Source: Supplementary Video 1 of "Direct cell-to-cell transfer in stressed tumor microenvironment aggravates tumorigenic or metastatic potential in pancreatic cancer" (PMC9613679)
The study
The authors build an in vitro mimic of the pancreatic tumour surroundings. Human pancreatic cancer cells (Panc0203 or Panc0327) are cultured with macrophages differentiated from U937 cells, in medium conditioned by fibroblasts, with gemcitabine and, for Panc0203, hypoxia. Cancer cells and macrophages carry different dyes; double-labelled cells are sorted and grown into clonal derivative lines. The authors ask whether material passes directly between cells, for example by exosomes or tunneling nanotubes (thin cell-to-cell bridges), and how derivative lines differ from the parent.

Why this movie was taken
It is part of the description of the morphology of one derivative line, SP0926, obtained from Panc0203 after sorting. It is a single-panel, greyscale transmitted-light movie (called bright-field by the authors), with no fluorescent marker. Culture conditions during filming, frame interval, total duration and scale are not given; no clock or scale bar is visible in the two frames seen.

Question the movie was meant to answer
What do the cells of this established line look like over time, and what shapes and contacts do they make with their neighbours?

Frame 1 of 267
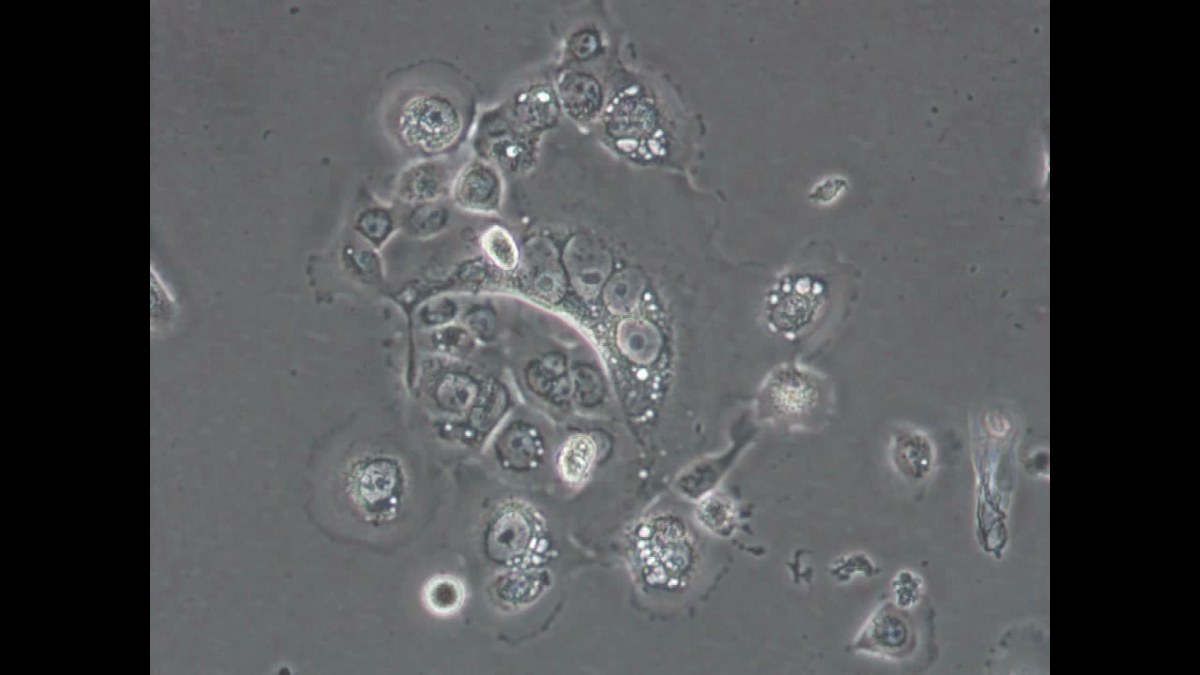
SP0926 is a clonal line grown from a sorted, double-labelled Panc0203 cell, and here it keeps several body plans side by side. Pancreatic carcinoma cells normally spread by pushing out actin-driven lamellae, and they hold together through cadherin junctions. The movie asks how this line's cells move, change shape and touch their neighbours.

Small cells form a compact epithelial chain and cluster with close borders. Others sit alone with a granular centre and a broad, thin, ruffle-edged lamella, so they are well spread on the dish. Curved around the cluster lies a giant cell that seems to hold about four large nuclei with prominent nucleoli in shared cytoplasm. Failed cytokinesis or cell fusion could produce it, and one frame cannot separate these or fully exclude tightly overlapped cells.

Many cells carry bright, refractile bodies around the nucleus, probably lipid droplets or vacuoles, which could reflect stress, storage or uptake. A few rounded, bright cells are weakly attached, and could be entering mitosis, dying or resting on others. An elongated cell reaches between neighbours near the giant cell's lower tip; it is a broad cell body and process, not evidently a tunneling nanotube. Without a marker, neither macrophage-derived content nor transfer can be read here.

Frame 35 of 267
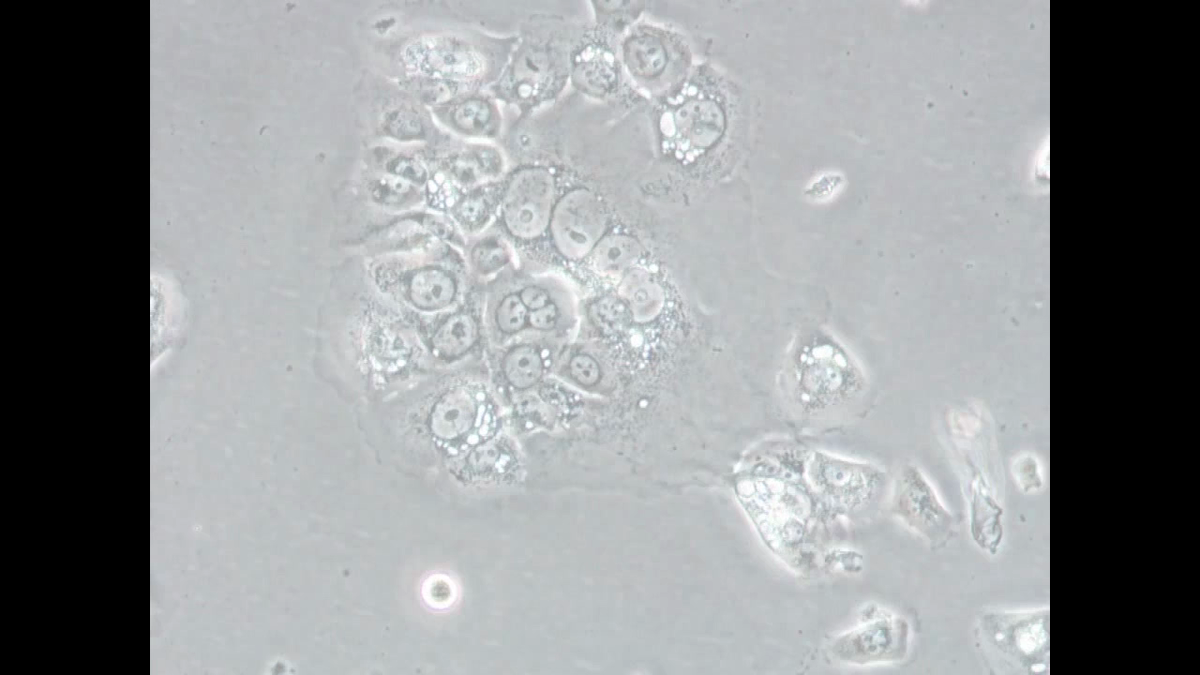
SP0926 cells are gathering into a tighter epithelial group, and one small cell comes to lie within the giant cell's outline. This neighbour, with a single speckled nucleus, starts beside a three-part nuclear clump and gains a sharp border against it by about frame 20. By about 30 its nucleus sits among the giant cell's granules, next to the lowest of its four large nuclei. The giant cell may be crawling over it or taking it in; this view cannot separate these. The giant cell's arched inner edge flattens early, then partly re-forms beside the clump.

The bright cell beside the giant cell splits into two touching rounded bodies by frame 3. One respreads by about 10 and the other by about 19, and two small nuclei then lie side by side there. A division is likely, although no chromosomes are resolved. A second bright cell respreads as a granular, vesicle-rich cell, arguing against death.

A spread, isolated cell crawls into the cluster's margin, probably by lamellipodia followed by cadherin contact. The heavily vacuolated cell withdraws and is joined by a migrating neighbour, leaving fine strands that are probably retraction fibres or lamellar edges. Overall brightening is illumination.

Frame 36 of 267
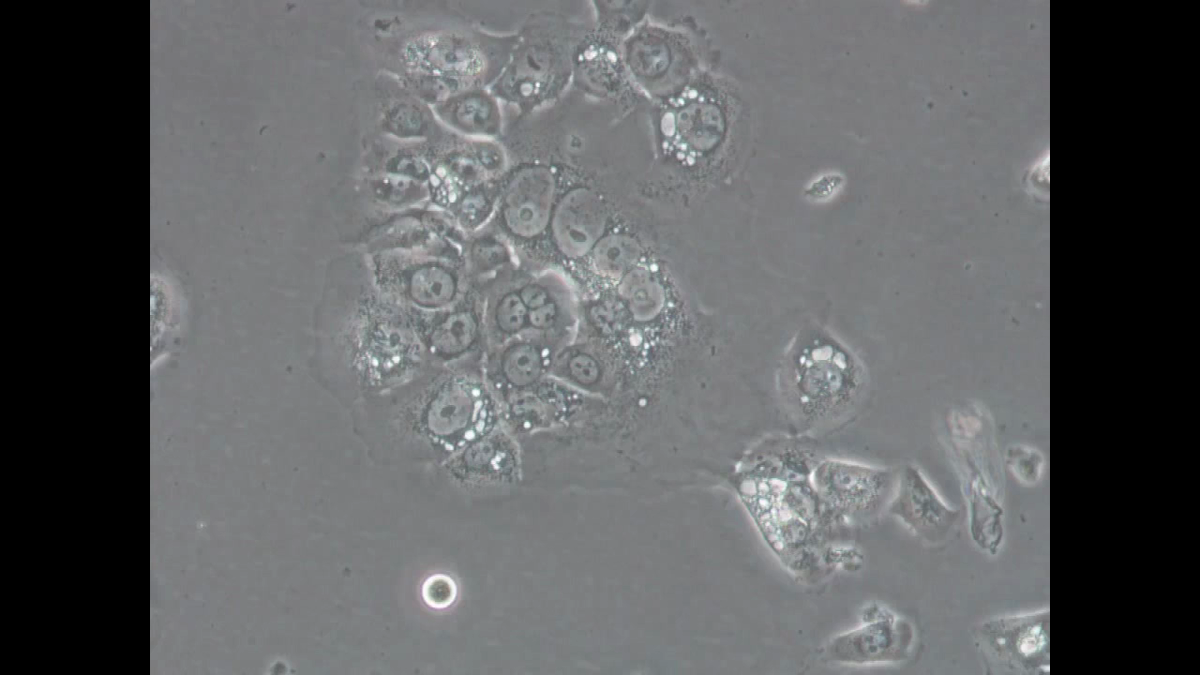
SP0926 cells essentially hold their arrangement over this single step. The abrupt darkening affects cells and empty dish alike, so it is a lighting change and not a physiological response. The epithelial group keeps its borders, the giant cell keeps its row of four large nuclei, and the smaller cell beside it keeps its tight clump of about three nuclear profiles. This fits slow crawling and junctions that outlast one frame interval.

The lone cell above the vacuolated group keeps its large refractile bodies in the same arrangement, capping one side of the nucleus. They are therefore persistent compartments, probably lipid droplets or vacuoles, and not glare from the brighter lighting. Its thin lamella lies close to the group's margin, but neither a stable junction nor any transfer can be read from this. The small, poorly spread cell at the far side of that group changes outline slightly, probably through cortical or edge activity, with no clear sign of division or death.

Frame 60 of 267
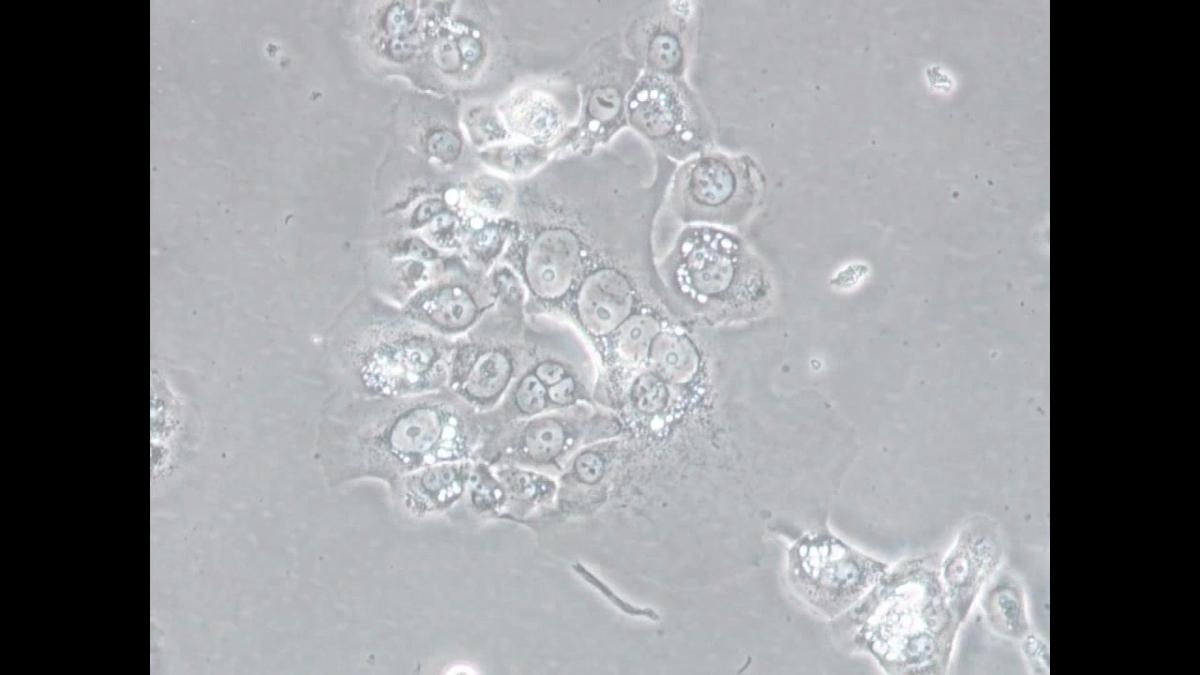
SP0926 cells are again trading solitary migration for contact. The lone vacuole-rich cell crawls to the vacuolated group, loses its broad skirt of lamella and forms a straight shared border by about the middle of the interval, probably through cadherin adhesion. It keeps its cap of refractile bodies and trails a thin strand from its rear. The strand runs into a faint, curved membrane edge, so a retraction fibre or stretched lamellar margin is likelier than a nanotube.

Beside the giant cell, two neighbours, one droplet-ringed, draw in their lamellae and press together. In the last few frames a smooth, curved edge begins to peel away from them. The giant cell's inner edge is arched and bright again beside the multinucleate cell, so its earlier flattening was reversible, probably as contractile tension shifts. The speckled nucleus near its lower tip belongs to the small neighbour that slid there earlier, not to the giant cell's own set of four.

The granular, vesicle-rich upper cell gradually thickens and rounds, but its nucleus remains visible, so mitosis is not shown. The abrupt shift of everything together is field repositioning, not collective migration.

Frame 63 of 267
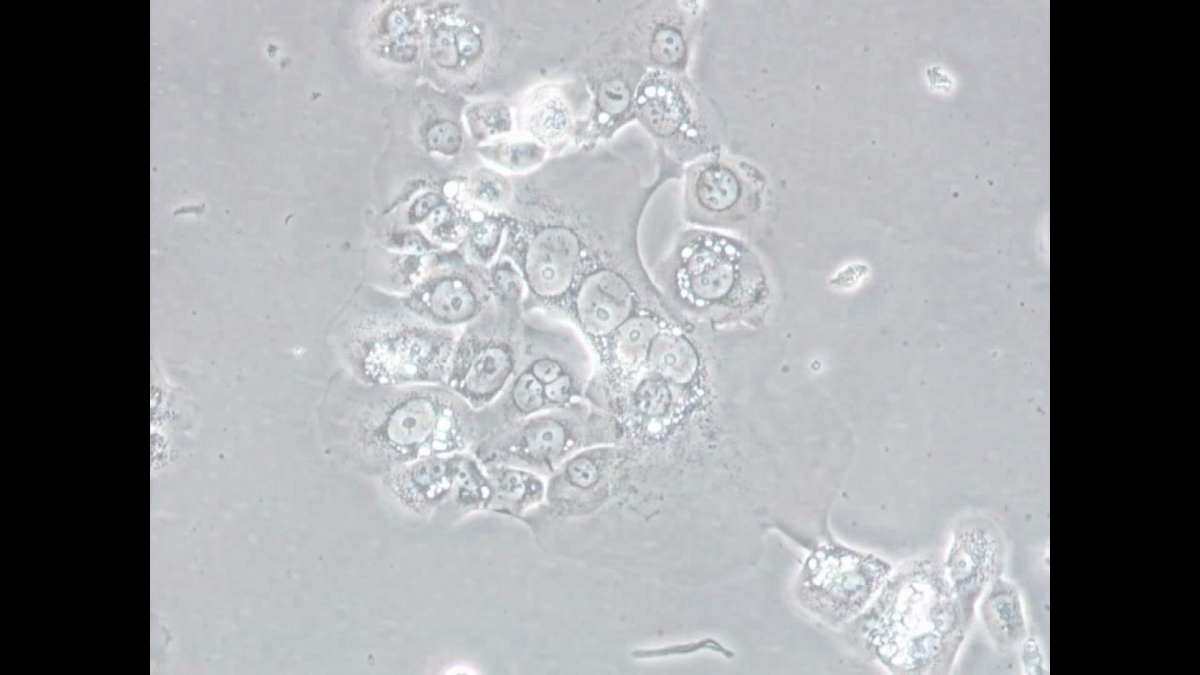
SP0926's giant cell and the droplet-ringed pair are coming apart along their shared edge. The smooth, curved margin facing the pair moves off while the pair's own borders stay in place and sharpen behind it, and the clear crescent between them widens. The giant cell's thin lamella is therefore probably withdrawing under contractile tension and opening a cell-free gap, with contact kept at the crescent's two ends.

The newly joined vacuole-rich cell presses further toward its group, and the tail behind it lengthens while the far tip stays nearly fixed. This supports an adhesion-anchored trailing process or retraction fibre and shows no transfer.

Small cells near the granular upper cell, and along the lower margin, gain crisper, brighter borders, probably as their edges thicken under contractile tension.

The giant cell's arched inner edge persists. The small neighbour's speckled nucleus stays lodged beneath the four large nuclei, and the other neighbour's three-part nuclear clump is unchanged. No division or fusion is visible.

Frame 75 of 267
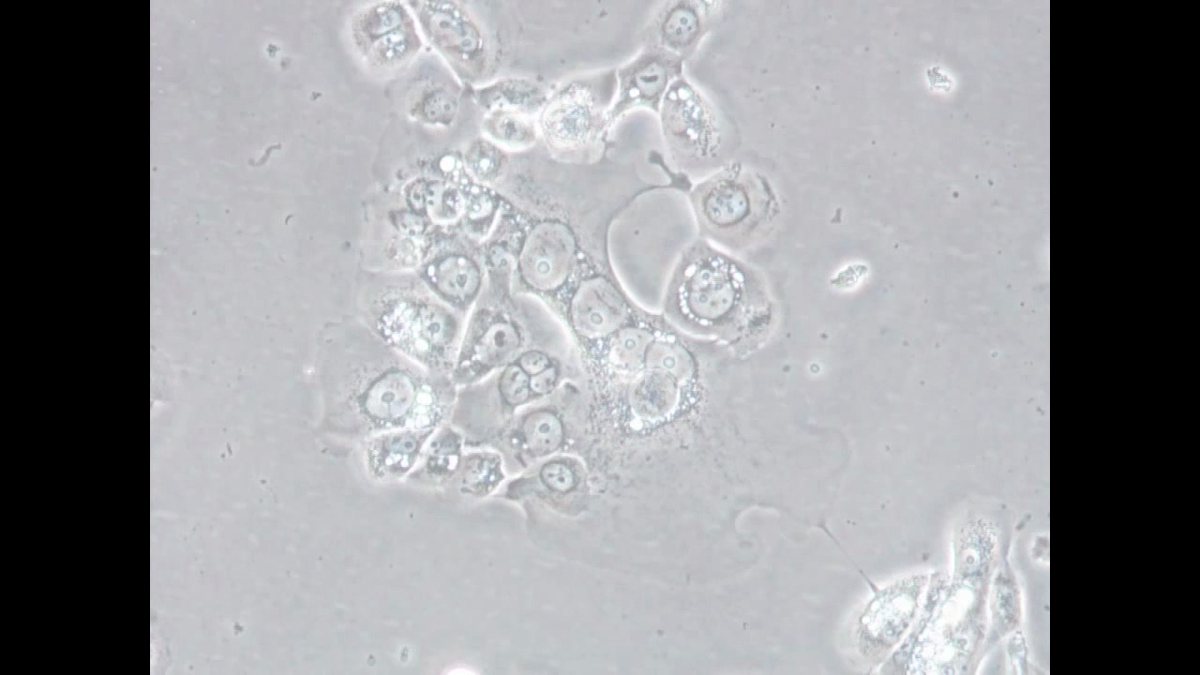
SP0926 cells are redistributing tension, opening space in some places while tightening contacts in others. Between the giant cell and the droplet-ringed pair, the cell-free gap widens steadily into an oval as the giant cell's taut margin retracts. Above the gap, a dark, narrowing stalk still ties the pair's upper cell toward that margin, probably an adhesive remnant.

The small cell lodged beneath the giant cell's nuclei changes abruptly. Around frames 72 to 73 its speckled nucleus loses its dark outline, a dark clump sits at the centre, and the cell becomes a larger sphere. This looks like nuclear envelope breakdown at the start of mitosis, although chromosomes are not labelled and injury could also round it.

Upper small cells rearrange into a more continuous chain with straight borders, and cells in the main cluster become more angular, consistent with contractile pulling through junctions. The vacuole-rich cell moves away with its group, drawing its tail into a fine strand ending near the giant cell's faint outer lamella. This favours a stretched tether or retraction fibre; continuity and transfer remain unproven.

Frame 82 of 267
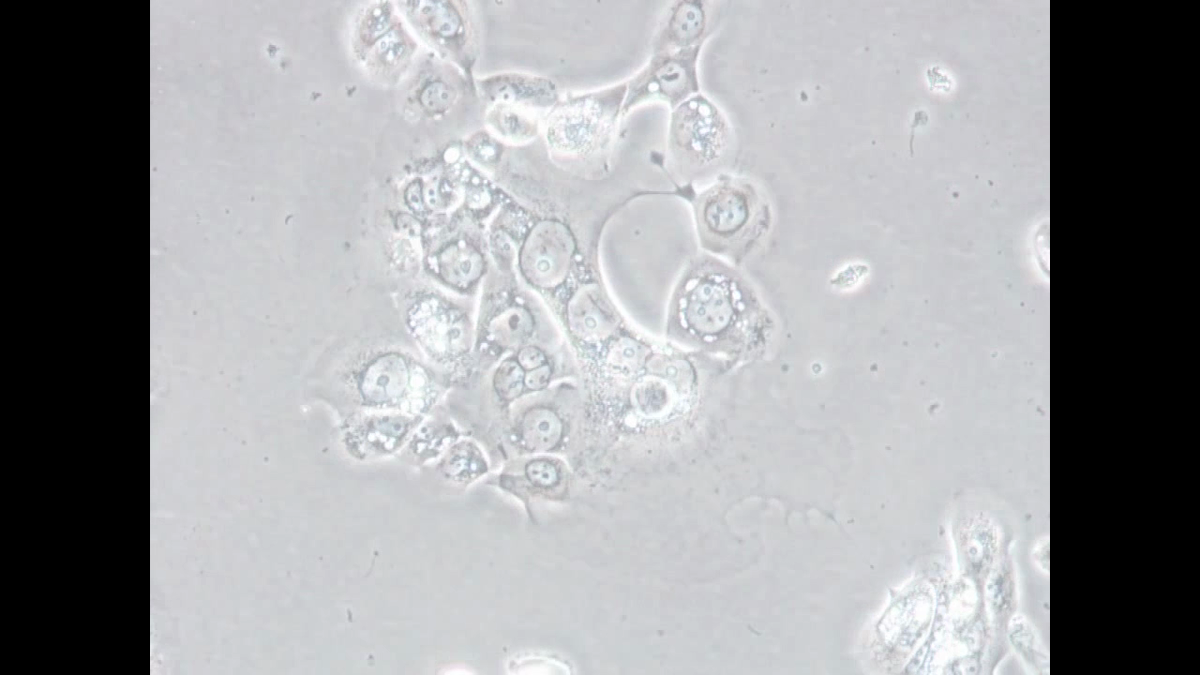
The small SP0926 cell lodged beneath the giant cell's nuclei continues to round up. From about frame 77 it tightens into a smaller sphere with a bright rim around a dark, granular centre, and it stays that way. Having just lost its nuclear outline, it is probably in mitosis. It could lie on the giant cell or inside it; in other epithelial cells, dividing cells can push into adherent neighbours (PMC5505699), but here the overlap came well before the rounding. The giant cell's four nuclei stay grouped.

The vacuole-rich cell's tail vanishes midway as its group rounds up, while a scalloped membrane edge remains where it ended. This fits release of a stretched retraction fibre, with no transfer shown.

The giant cell's margin bows further back, widening the gap, and the dark stalk thins to a knob on a thread, as expected of an adhesive remnant under tension.

Along the cluster's far lower edge, small cells spread outward behind a ruffling lamella, loosening their contact with the lowest cell.

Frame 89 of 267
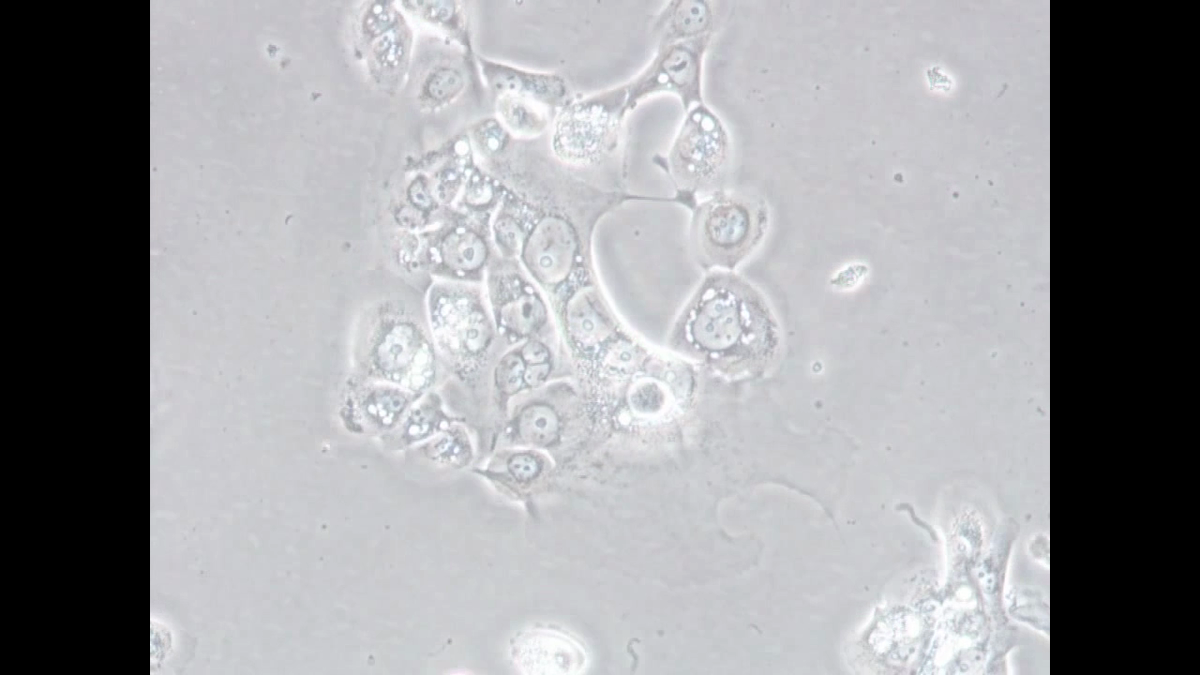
SP0926 cells along the cluster's far lower edge give up their outward spread, showing that the advance was a transient protrusion. Their ruffling lamella collapses in the first half of the interval, leaving a small remnant on the dish, and the cells move inward as borders around the vacuole-filled neighbour straighten and brighten. Contractility probably now outweighs protrusion.

The droplet-ringed pair likewise compacts, narrowing its shared border to a short neck. Its upper cell stays linked to the giant cell by a dark node and a lengthening thread, as expected of adhesion under tension.

Where the tail let go, the scalloped outer membrane edge smooths into a broad, concave arc, probably as contraction pulls it taut between anchored points. The cell lodged beneath the giant cell's nuclei grows smaller and more refractile and keeps its dark centre, so it has stayed rounded without dividing so far.

The wavy filament by the lower vacuolated group is probably drifting debris: a similar one lay free nearby one frame earlier, so it is not evidence of a nanotube.

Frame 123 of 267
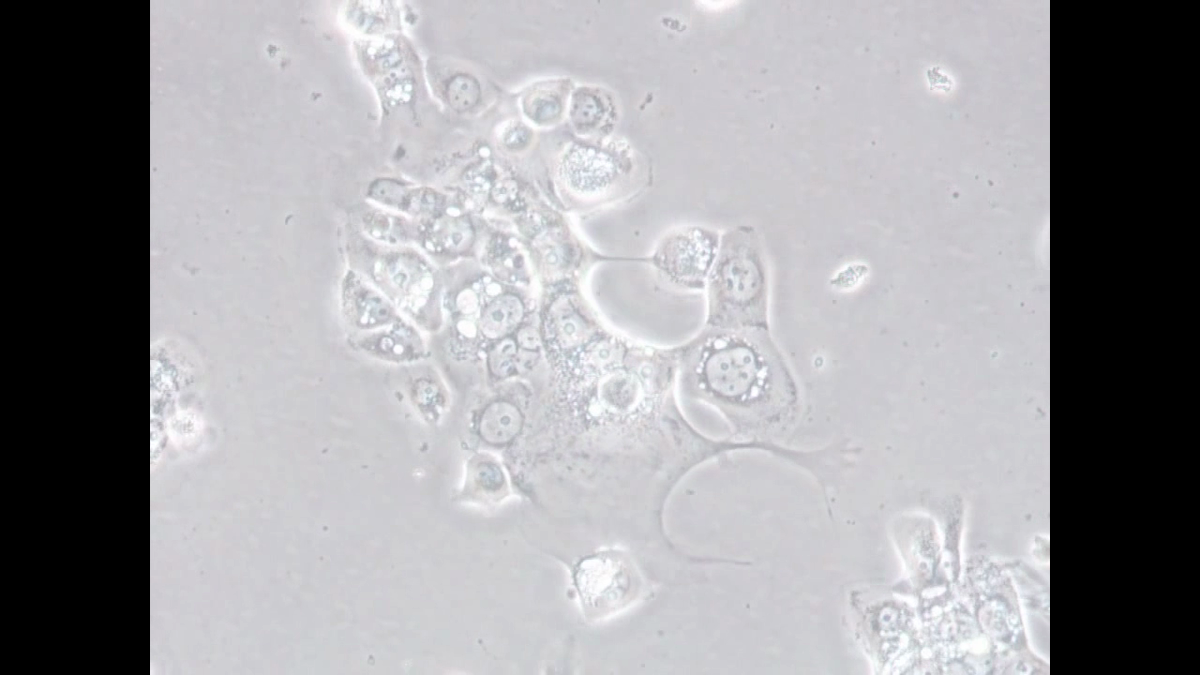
SP0926's bridges behave as stretched cell processes that thin and let go while their owners regroup. The vesicle-filled cell in the upper chain moves toward the droplet-ringed pair. Its link to the cell above draws into a thread around mid-interval and disappears by about 117, and by the end it shares a straight border with the pair's upper cell, probably adhesive. The granular upper cell's link to the departing chain cell also thins before being lost. In other cells, partners that move apart can leave bridges that become tunneling nanotubes (PMC13237313). An origin by stretching therefore argues against new outgrowth but does not exclude nanotubes; no transfer is visible.

The giant cell's thread survives and now ends on this newcomer, while the gap beneath narrows. Its outer arc thickens into a taut, concave cord with branched tips, as expected of contraction between anchored points.

In the main cluster, one cell's refractile bodies become fewer and larger, probably coalescing or swelling vacuoles. The cell lodged beneath the giant cell's nuclei stays rounded and undivided, a long arrest if it is in mitosis. Below, the isolated bright cell crawls toward the giant cell and becomes angular.

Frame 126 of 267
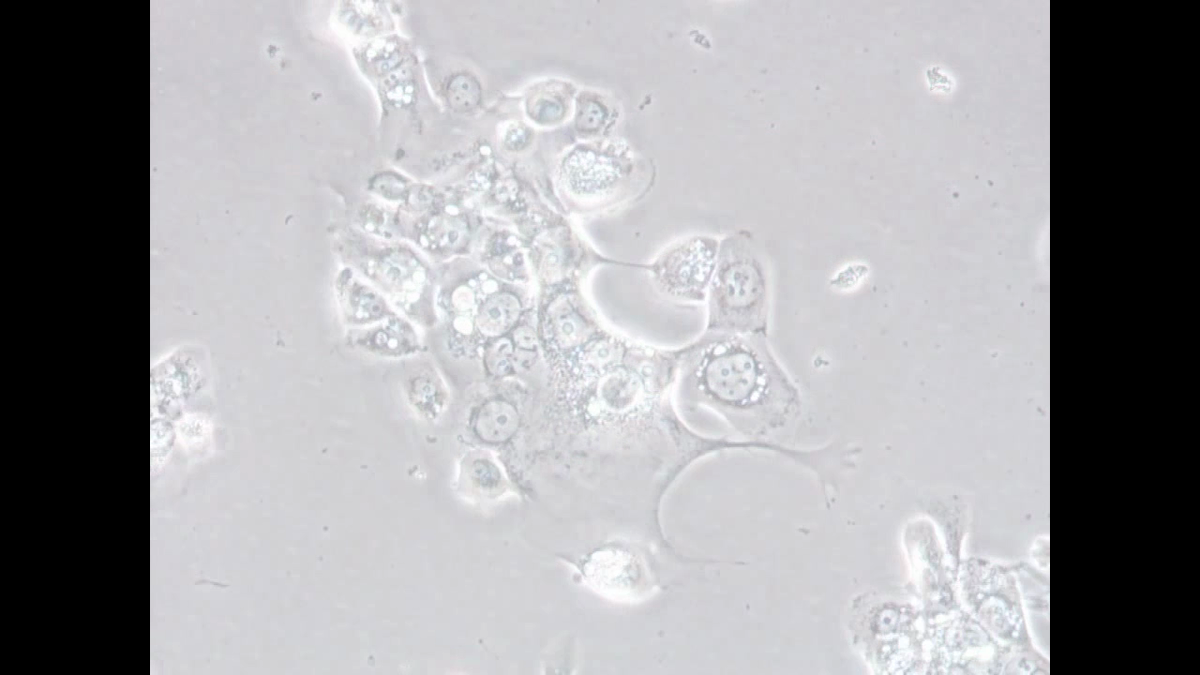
The isolated, vesicle-filled SP0926 cell below the giant cell switches from spreading to contraction. Between frames 124 and 125 it pulls in its lower corner and thickens into a bright oval that hides its nuclear region, then holds that form. Short processes still anchor its sides, so actomyosin retraction with partial loss of adhesion is likeliest. Early mitotic rounding or injury remains possible, but no chromosomes or blebbing are visible. The main cluster changes no more than usual in that step, so the contraction is a fast, local event in this cell.

The newcomer joined to the pair's upper cell shifts toward the crescent-shaped gap and draws into a cone aimed at the giant cell. Their bridge tilts and its thin section shortens as the bases taper, as expected of a shared elastic link under tension; this does not show open cytoplasm or transfer.

The giant cell's concave cord, grouped nuclei and rounded lodged cell persist, suggesting locally balanced tension.

